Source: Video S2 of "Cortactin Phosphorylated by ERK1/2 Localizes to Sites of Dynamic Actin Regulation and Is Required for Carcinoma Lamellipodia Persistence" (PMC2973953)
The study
The authors examine cortactin, an actin-binding protein, and its phosphorylation at serines 405 and 418 in tumor cells. They test what cortactin and these sites do in cell motility, adhesion and lamellipodia (flat, actin-based protrusions of the cell edge).

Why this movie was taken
It is the cortactin knockdown condition of a live-imaging series that also includes control cells and knockdown cells re-expressing wild-type or S405/418A mutant cortactin. The cell is an MTLn3 rat mammary adenocarcinoma cell transfected with siRNA against rodent cortactin and, 48 h later, with mCherry-beta-actin (red; reports actin and serves as the lamellipodia marker). Cells on fibronectin-coated glass were serum-starved for 3 h, given 100 ng/ml EGF and imaged immediately by swept-field fluorescence microscopy. Single red-channel panel. The methods state one image every 5 s for 15 min (181 frames), but this file has 91 frames, so its exact interval and duration are uncertain. No clock or scale bar is visible in the frames supplied.

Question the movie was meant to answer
How does the edge of a cortactin-depleted cell behave over time after EGF: does it protrude or retract, where, how far and for how long?

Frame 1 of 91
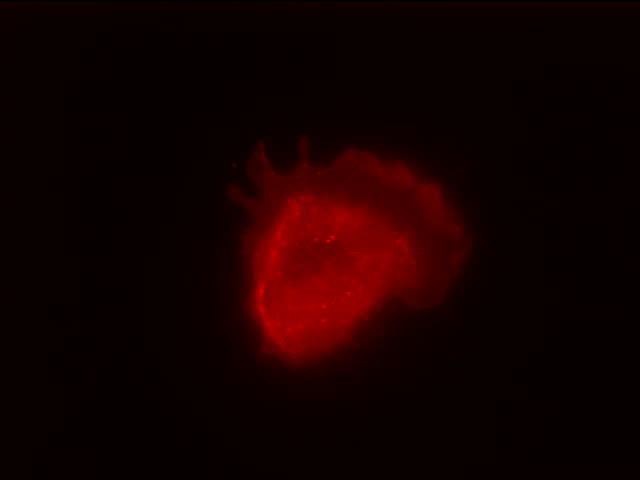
This MTLn3 carcinoma cell, treated to deplete cortactin, already has a broad actin-rich sheet at the first frame, so the treatment has not left it unable to spread an edge. The thin sheet wraps one side of the thicker cell body, and mCherry-actin is brighter in scalloped folds along its rim, as expected of low ruffles on a lamellipodium. A few short, finger-like projections, either filopodia or retraction fibres, extend from the neighbouring margin. The opposite flank has no broad sheet but carries a bright actin band, probably a contractile cortical bundle. Puncta in the body may be actin patches or vesicle-associated actin; the dimmer central area probably marks the nucleus.

In MTLn3 cells, EGF receptor signalling is known to release cofilin, whose severing makes new filament ends, and Arp2/3 then builds branches that push the membrane outward (PMC3850953), while adhesions to fibronectin anchor the gain and myosin pulls back. Cortactin binds Arp2/3 and filaments and stabilises branches (PMC5675706), so its loss might make protrusions less persistent rather than prevent them.

EGF has only just been added, and one frame cannot tell whether this sheet predates it or is advancing. The test is whether the rim now extends, holds or withdraws. The frame cannot confirm how complete the knockdown is.

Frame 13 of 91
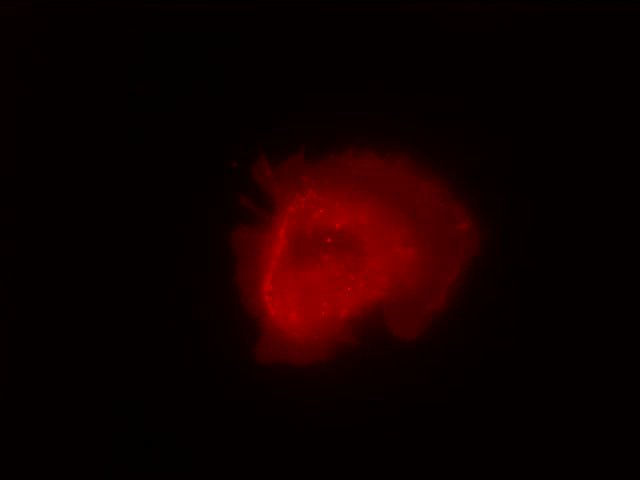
The cortactin-depleted cell is now spreading in several directions, so the machinery that starts protrusion still works with cortactin reduced. Little changes over the first few frames. The existing lamellipodium then advances, modestly along its outer rim and furthest at its lower lobe, while the bright folds along its scalloped rim fade and the rim smooths out, probably as ruffles flatten. A thin sheet also emerges beyond the actin band on the flank that had none, and separately the upper sheet fills in between the bases of the finger-like projections. The band persists and now lies inside the margin, like a bundle at the boundary between the thick body and new lamella.

At the rear end, the thick body draws back while the outer edge barely moves, exposing a thin skirt. There, flattening explains more than outward growth.

A short lag and then broad protrusion fits the known EGF response of MTLn3 cells, in which cofilin and Arp2/3 probably generate new pushing filaments. Residual cortactin may contribute. Whether these gains last is still open.

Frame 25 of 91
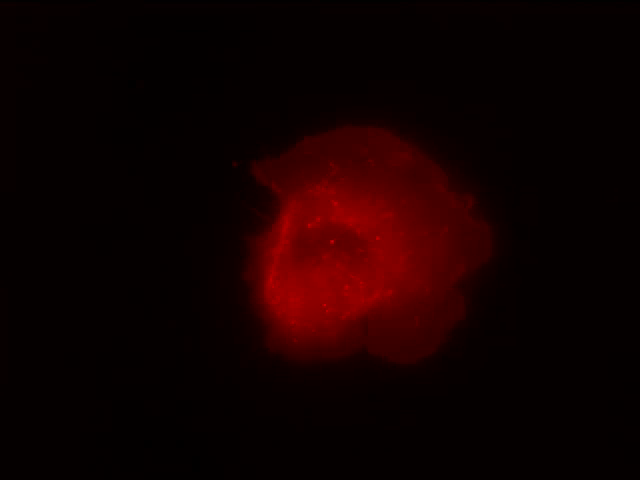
The cortactin-depleted cell now has a lopsided response: protrusion continues at the top and the lower lobe, while the flank beyond the actin band loses ground. The upper sheet advances steadily and takes in the base of the upper finger-like projection, leaving a pointed corner that is probably still anchored. The lower lobe lengthens and widens until only a narrow cleft separates it from the rear skirt. Between them, the outer margin gains early, then largely holds, with small folds that may be ruffles.

The flank sheet that appeared earlier narrows and fades, and the adjacent rear corner draws in, so at least that gain was short-lived. Weak adhesion or myosin pull could explain this, as could unstable branched actin with little cortactin; actin signal alone cannot separate them. A bright actin line along the body's border with the lobe probably marks a bundle at the former margin. Sustained advance elsewhere shows that depletion has not made every protrusion collapse quickly.

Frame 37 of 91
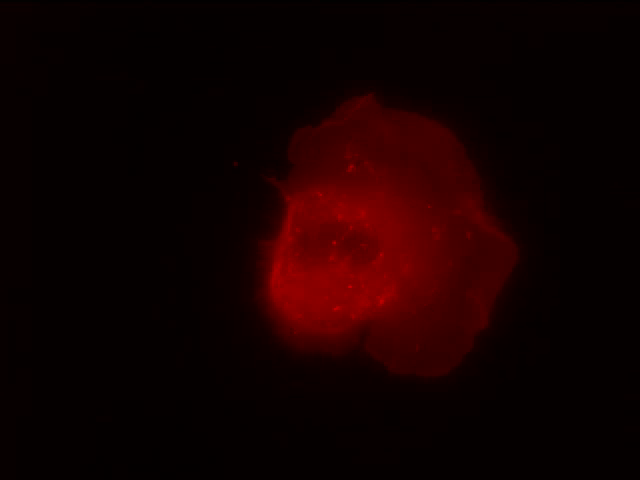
The cortactin-depleted cell is polarising: the top, outer margin and lower lobe keep gaining ground while the opposite side gives way. The outer margin, which had largely held, now resumes its advance. The notch between it and the lower lobe fills in early, then a smaller notch reopens there beside an actin-bright fold, so the two do not yet form one front. A second bright ridge builds just above the side corner, where the edge has slowed, probably a ruffle folding at a stalled margin. Later a narrow peak pushes out at the top, with a bright actin line across its base that may be a ruffle or the former margin.

The sheet pulls out of the upper corner, leaving a thin, shortening process, probably a retraction fibre still held by adhesion. The flank sheet remains reduced and the rear skirt shrinks, so the actin band lies close to the cell edge. Myosin pull on weakening adhesions could explain these losses. The actin line at the lobe's border breaks into puncta, perhaps as that bundle disassembles.

The rear of the thick body and the nuclear region creep forward, but by only about a fifth to a third of the front's gain, so this is mostly edge extension with slow translocation beginning. Local loss alongside renewed advance argues against uniform protrusion failure, but without controls it cannot show whether persistence is reduced.

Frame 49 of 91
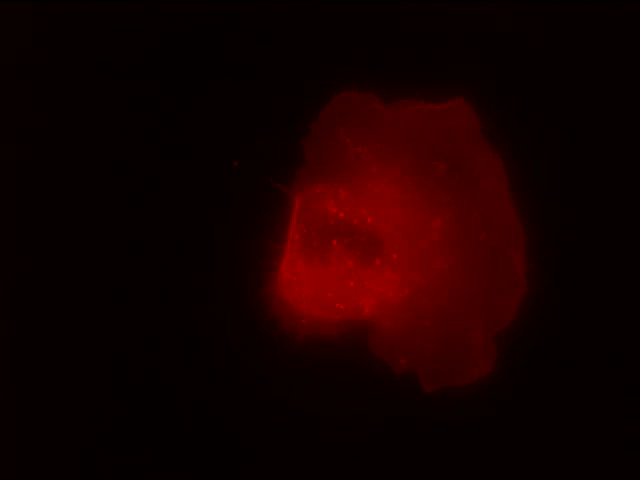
The cortactin-depleted cell strengthens its polarity by broadening its front while the rear draws in. The outer margin advances most between the top and the side corner. That corner gains a little early and then holds, so the neighbouring edge catches up, the bright ridge beside it fades and the front straightens. Later the upper shoulder pushes out into a new corner with an actin-enriched rim, probably fresh branched-actin assembly or a low ruffle. The lower lobe also extends, though the notch between it and the outer margin persists, with an actin-bright fold beside it.

Behind, the rear skirt narrows, the upper sheet's rear-facing edge withdraws, and the flank sheet is essentially gone. The actin band straightens at the cell edge, as a bundle under myosin tension might. The rear of the body moves forward faster than before, along with the nuclear region, so edge extension is increasingly joined by translocation.

Halfway through the movie, protrusion is still being renewed, so any defect here is not an early stall; gains at one site pause while others start.

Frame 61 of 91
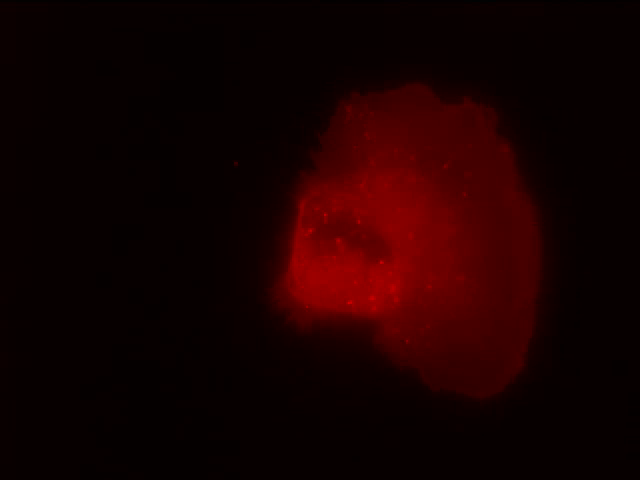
The cortactin-depleted cell is consolidating its separate protrusions into one broad leading edge. The notch between the outer margin and lower lobe fills early, leaving a smooth arc that keeps advancing steadily, which suggests actin assembly is now more even along this front. The top stays patchier: a bright line marks the upper shoulder in the first half and then fades, probably a ruffle, while the neighbouring dip grows into a new peak and shallow notches form beside the shoulder.

The upper sheet's rear-facing edge becomes jagged as it withdraws, as expected if membrane pulls back between points still held by adhesions, and the thin retraction process disappears. The actin band moves slightly forward and stands out a little less from the body; its own brightness barely changes, so this is weak evidence for disassembly or relaxation. The nuclear region also shifts toward the front at an unchanged slow pace, supporting translocation, though the outer margin gains more.

More puncta appear across the lamella; these may be actin patches or vesicle-associated actin. The sustained advance shows that this cell's reduced cortactin still permits long-lived protrusion at the front, with local losses mainly elsewhere.

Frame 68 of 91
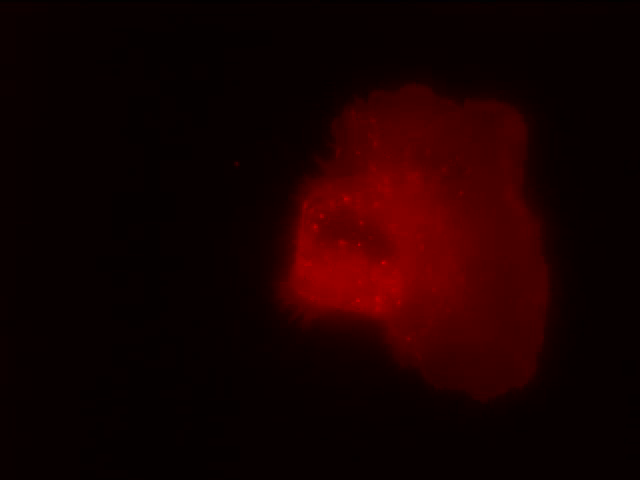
The cortactin-depleted cell starts another local burst of protrusion, so the even front seen earlier gives way to two lobes. The upper shoulder pushes outward fastest, quickly at first and then more slowly, and becomes a smooth, rounded lobe. The margin just below it hardly moves and is left as a shallow dip. The outer margin and the corner of the lower lobe keep advancing by smaller amounts, while the top and lowest tip largely hold.

The bulge's smooth, broad shape suggests new Arp2/3-branched actin pushing locally, probably where the signal or adhesion favours it, although release of membrane tension could contribute. Renewed extension this late shows that reduced cortactin has not exhausted the cell's protrusive response.

Behind, the upper sheet's rear corner draws in slightly, and short spikes, probably retraction fibres, remain on its rear-facing edge and the rear skirt. The actin band stays weak against the body. The rear edge and nuclear region keep creeping forward at about the earlier pace, so slow translocation continues beneath the much larger local extension.

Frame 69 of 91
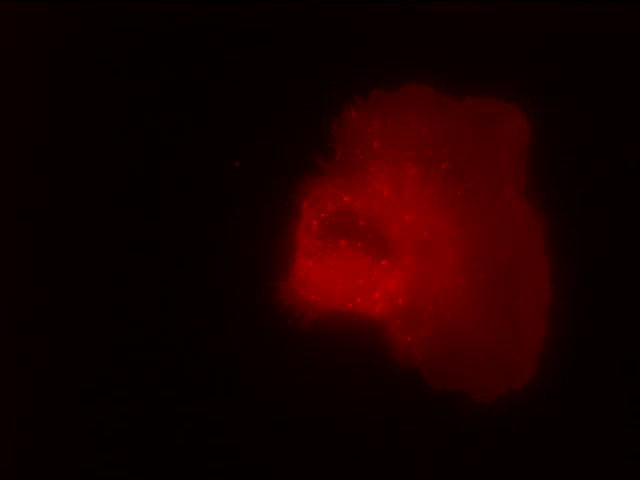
The cortactin-depleted cell keeps extending its front: in this single frame step the upper shoulder gains another thin strip, and the rest of the side-facing margin, from the shallow dip through the outer margin to the flank of the lower lobe, moves out by about as much. The top and lowest tip hold. The newest lobe has therefore not collapsed straight after its burst, and the dip below it is no longer lagging in this step, which fits actin assembly along the whole side-facing front, though one step is too short to judge persistence.

Behind the front, the rear edge, its short spikes and the nuclear region stay in place within this step. Several puncta in the lamella appear to change position or brightness, while most of those around the nucleus remain. The whole image brightens and is redrawn at this frame, so these sudden changes in puncta are weak evidence of vesicle movement or actin-patch turnover, and the size of the edge step may also be slightly exaggerated.

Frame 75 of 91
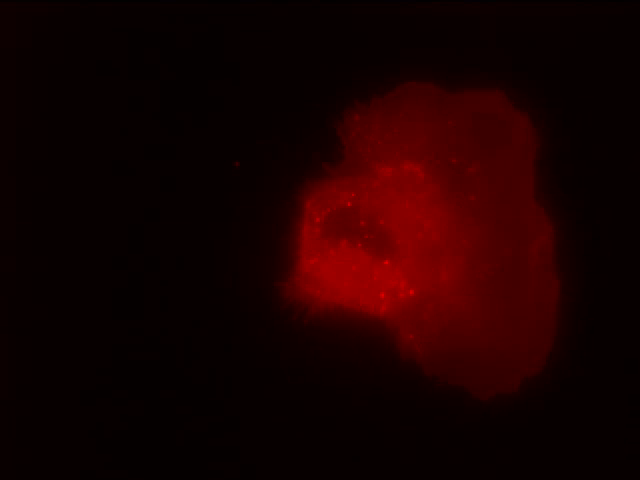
The cortactin-depleted cell keeps its newest lobe and again pushes along most of its front. The upper shoulder's top edge climbs and sharpens into an angled corner, so it has outlasted its burst. The shallow dip also advances, and the outer margin gains at least as much. The lowest tip holds. Actin assembly is therefore probably spread along the side-facing front rather than confined to the shoulder. Faint streaks just inside the outer margin late on may be a low ruffle.

Behind, the upper sheet's rear-facing edge draws in and its spikes shorten, while the cell's rear edge and nuclear region shift slightly forward. Modest translocation thus continues, probably as myosin contraction and adhesion release let the rear follow.

A cluster of actin-rich patches brightens and persists where the thick body meets the upper sheet. It could be a dorsal ruffle, local assembly or vesicle-associated actin; this marker alone cannot distinguish them.

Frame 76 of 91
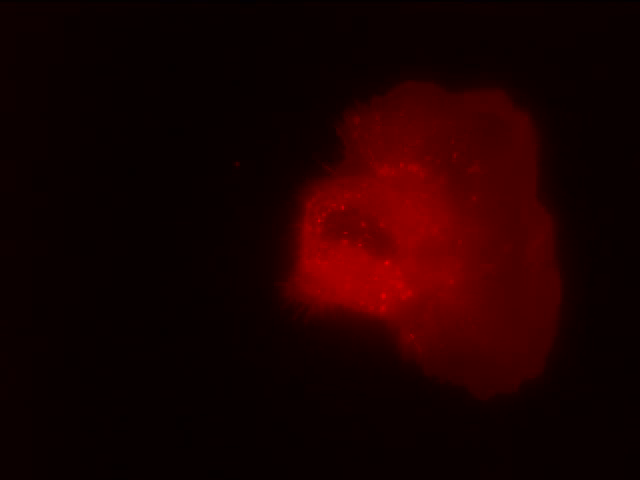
The cortactin-depleted cell is still pushing out its side-facing front: in this single step the outer margin and the dip below the upper shoulder each gain a thin strip, while the top and lowest tip hold. The faint streaks just inside the outer margin persist, which modestly supports a low ruffle or fold there. The rear edge and nuclear region barely move within this step, too short an interval to judge translocation.

The actin-rich cluster where the thick body meets the upper sheet stays in place, and its two arcs now look like a row of puncta. Puncta also look crisper around the nucleus and in the lamella, and fine processes show better at the upper sheet's rear-facing edge and the rear skirt. Because this sharpening and brightening are cell-wide and sudden, a refresh of the image explains them better than new actin assembly. The beaded look therefore does not by itself separate actin patches or vesicle-associated actin from a low dorsal ruffle; the fine processes are probably existing retraction fibres.

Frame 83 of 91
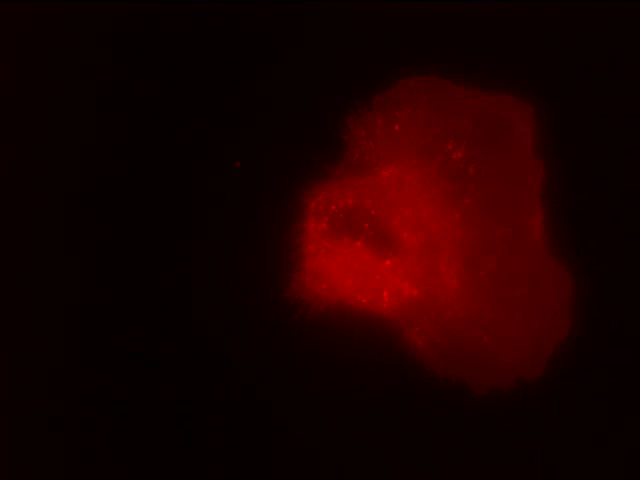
The cortactin-depleted cell now loses ground along part of its main front while pushing out right beside it, so the side-facing edge no longer advances as one. The lower outer margin bulges early into a blunt point, then broadens into a rounded lobe. The stretch just above it, which had been gaining, draws inward by about 2% of the cell's starting width and leaves a concave edge, while the margin above that still gains slightly. As the edge withdraws, the streaks that lay just inside it meet the rim and become a bright actin line there, as expected of a ruffle or membrane folding back. Uneven adhesion, actin turnover or myosin pull could explain the split; this marker cannot separate them.

The dip between the top and upper shoulder fills in, but the shoulder's top edge sags slightly and the lowest tip withdraws a little. This is the first clear loss along this stretch of the front, though it is small and new extension continues.

The actin-rich row at the body's border breaks up and mostly fades, leaving one small bright patch, so it was a transient structure. The nuclear region and rear edge keep moving forward at the same slow pace, so translocation has not stopped.

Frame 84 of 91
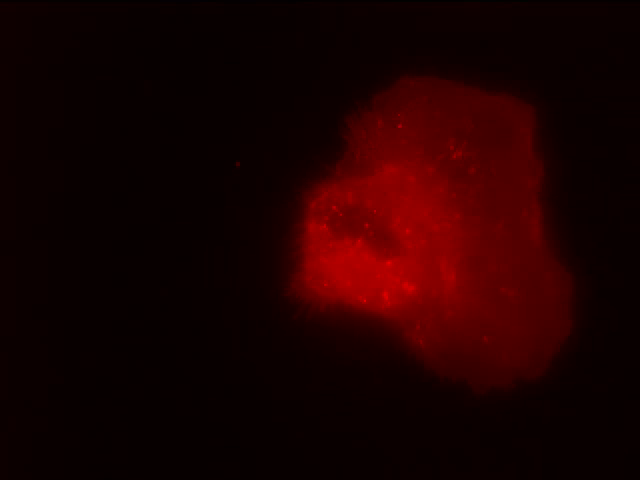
The cortactin-depleted cell essentially holds its outline in this single step. The rounded lobe on the lower outer margin keeps its gain, and the withdrawn stretch above it neither clearly recovers nor draws in further. The split between neighbouring parts of the front therefore lasts at least one more frame. Actin signal remains along the withdrawn rim and looks a little broader and more diffuse just inside the edge, which would fit a low ruffle folding back, though the change is too small to establish inward movement.

Inside the cell, puncta in the lamella appear to shift or change brightness, and a short patch that was already present where the thick body meets the lamella facing the outer margin looks brighter. The image is sharpened and brightened as a whole at this frame, so these changes do not establish vesicle movement or new actin assembly. The rear edge and nuclear region move too little within this step to show translocation.

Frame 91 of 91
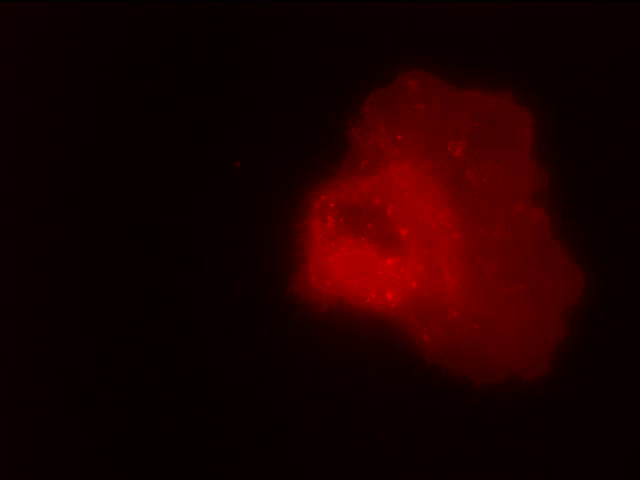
The cortactin-depleted cell ends the movie still protruding, but in small neighbouring patches that gain and lose ground at the same time. The rounded lobe on the outer margin sharpens into a point and extends, while its lower flank and the lowest tip draw in. The withdrawn stretch above the lobe recovers along its lower part. Late on, a narrow notch opens higher up that margin beneath a small new bulge, so the earlier withdrawal there was partly reversible. The side of the upper shoulder slips back slightly. A peak rises at the top as the dip beside it reopens, so that filling did not last.

Gains and losses now roughly cancel, so the cell's spread area no longer grows. This patchiness probably reflects local competition between actin assembly, adhesion and myosin pull; less stable Arp2/3 branches with little cortactin would also fit. The rear edge and nuclear region still shift slightly forward.

Overall, this cell kept a long-lived, renewing front after EGF: until this late patchy phase the side-facing edge paused but hardly ever withdrew, and the short-lived gains were mainly at the flank opposite it. Whether cortactin loss changes persistence requires comparison with many control and re-expression cells.

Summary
After EGF, this cortactin-depleted MTLn3 cell converted a one-sided sheet into a broad front and translocated slowly. Branched-actin assembly probably pushed the edge while fibronectin adhesions held gains and myosin drew in the rear, but only mCherry-actin was imaged. Little changed over the first few frames; by frame 13 several edges had spread, including the rear-side flank. That flank sheet faded by frame 25 and was essentially gone by 49, as the cell polarised. Separate protrusions merged into a smoother front by frame 61. A new upper lobe burst out by 68 and largely lasted, with the side-facing front advancing through 76. By 83 the front split, with one stretch withdrawing slightly beside a growing lobe, and this patchiness continued to 91. The nuclear region crept forward from early on at a nearly constant pace, about a fifth of the cell's starting width in all, and the rear followed. Times stay in frames because the interval is uncertain: keeping every second of the 181 stated images would give exactly 91, which favours 10 s steps and 15 min, but 5 s and 7.5 min cannot be excluded.

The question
The edge mostly protrudes, and retraction is local. The outer margin advances by roughly half the cell's starting width, with gains at the top too, and the spread area rises by about 60% before levelling off after about frame 70. Until frame 76 the established side-facing front pauses but hardly withdraws; clear losses there come only afterwards and are small. The flank sheet disappears, the rear-facing margins withdraw, and the lowest tip draws back after 76. The movie therefore answers where and for how long, in frames, clearly for this cell, and how far only relatively, without a scale bar.

It does not show reduced persistence. The one control cell supplied spreads until about frame 20 to 25 and then partly falls back, while the supplied wild-type re-expression cell shrinks overall and the S405/418A cell changes little, so this knockdown cell spreads most of the four. In other work, polarised control MTLn3 cells spent about 44% of 30 min protruding and 37% retracting at the lamellipodium (PMC3850953). Yet these are single cells, the control touches neighbours and goes out of focus, the re-expression cells are seen through tagged cortactin rather than actin, and knockdown is not confirmed here. They cannot establish what cortactin does.

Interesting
1. Bright actin folds tend to sit where the edge is slow or withdrawing: above the side corner (33–40), at the upper shoulder (46–55) and on the withdrawn stretch (80–84). Much of the fast-advancing front has no bright rim, and the folds on the scalloped edge in frame 1 fade by 19 as it smooths. Stalled edges may fold into ruffles when adhesion fails. Confidence is moderate for the pattern, low for the cause. Imaging Arp2/3 and paxillin with a membrane marker, by TIRF, in control and knockdown cells would test this.

2. The rear actin band marks one flank early, straightens by 49, then gradually stops standing out from the body (61–91) as the rear moves forward. The band's own signal does not fall late on; the body around it brightens. So disassembly or relaxation is only one reading, and bleaching is unlikely because whole-cell signal rises. Confidence is low to moderate. Labelled myosin light chain, or Rho-kinase inhibition, would test it.

3. A row of actin-rich patches builds where the body meets the upper sheet (about 72–78) and mostly fades by 83, while other puncta remain around the nucleus. It could be a small dorsal ruffle, endocytic patches or vesicle-associated actin after EGF receptor uptake. Confidence in its transience is fair, in identity low; puncta that seem to change abruptly at 69, 76 and 84 should be discounted, because the image is redrawn there. Labelled EGF with endosome and clathrin markers would distinguish them.

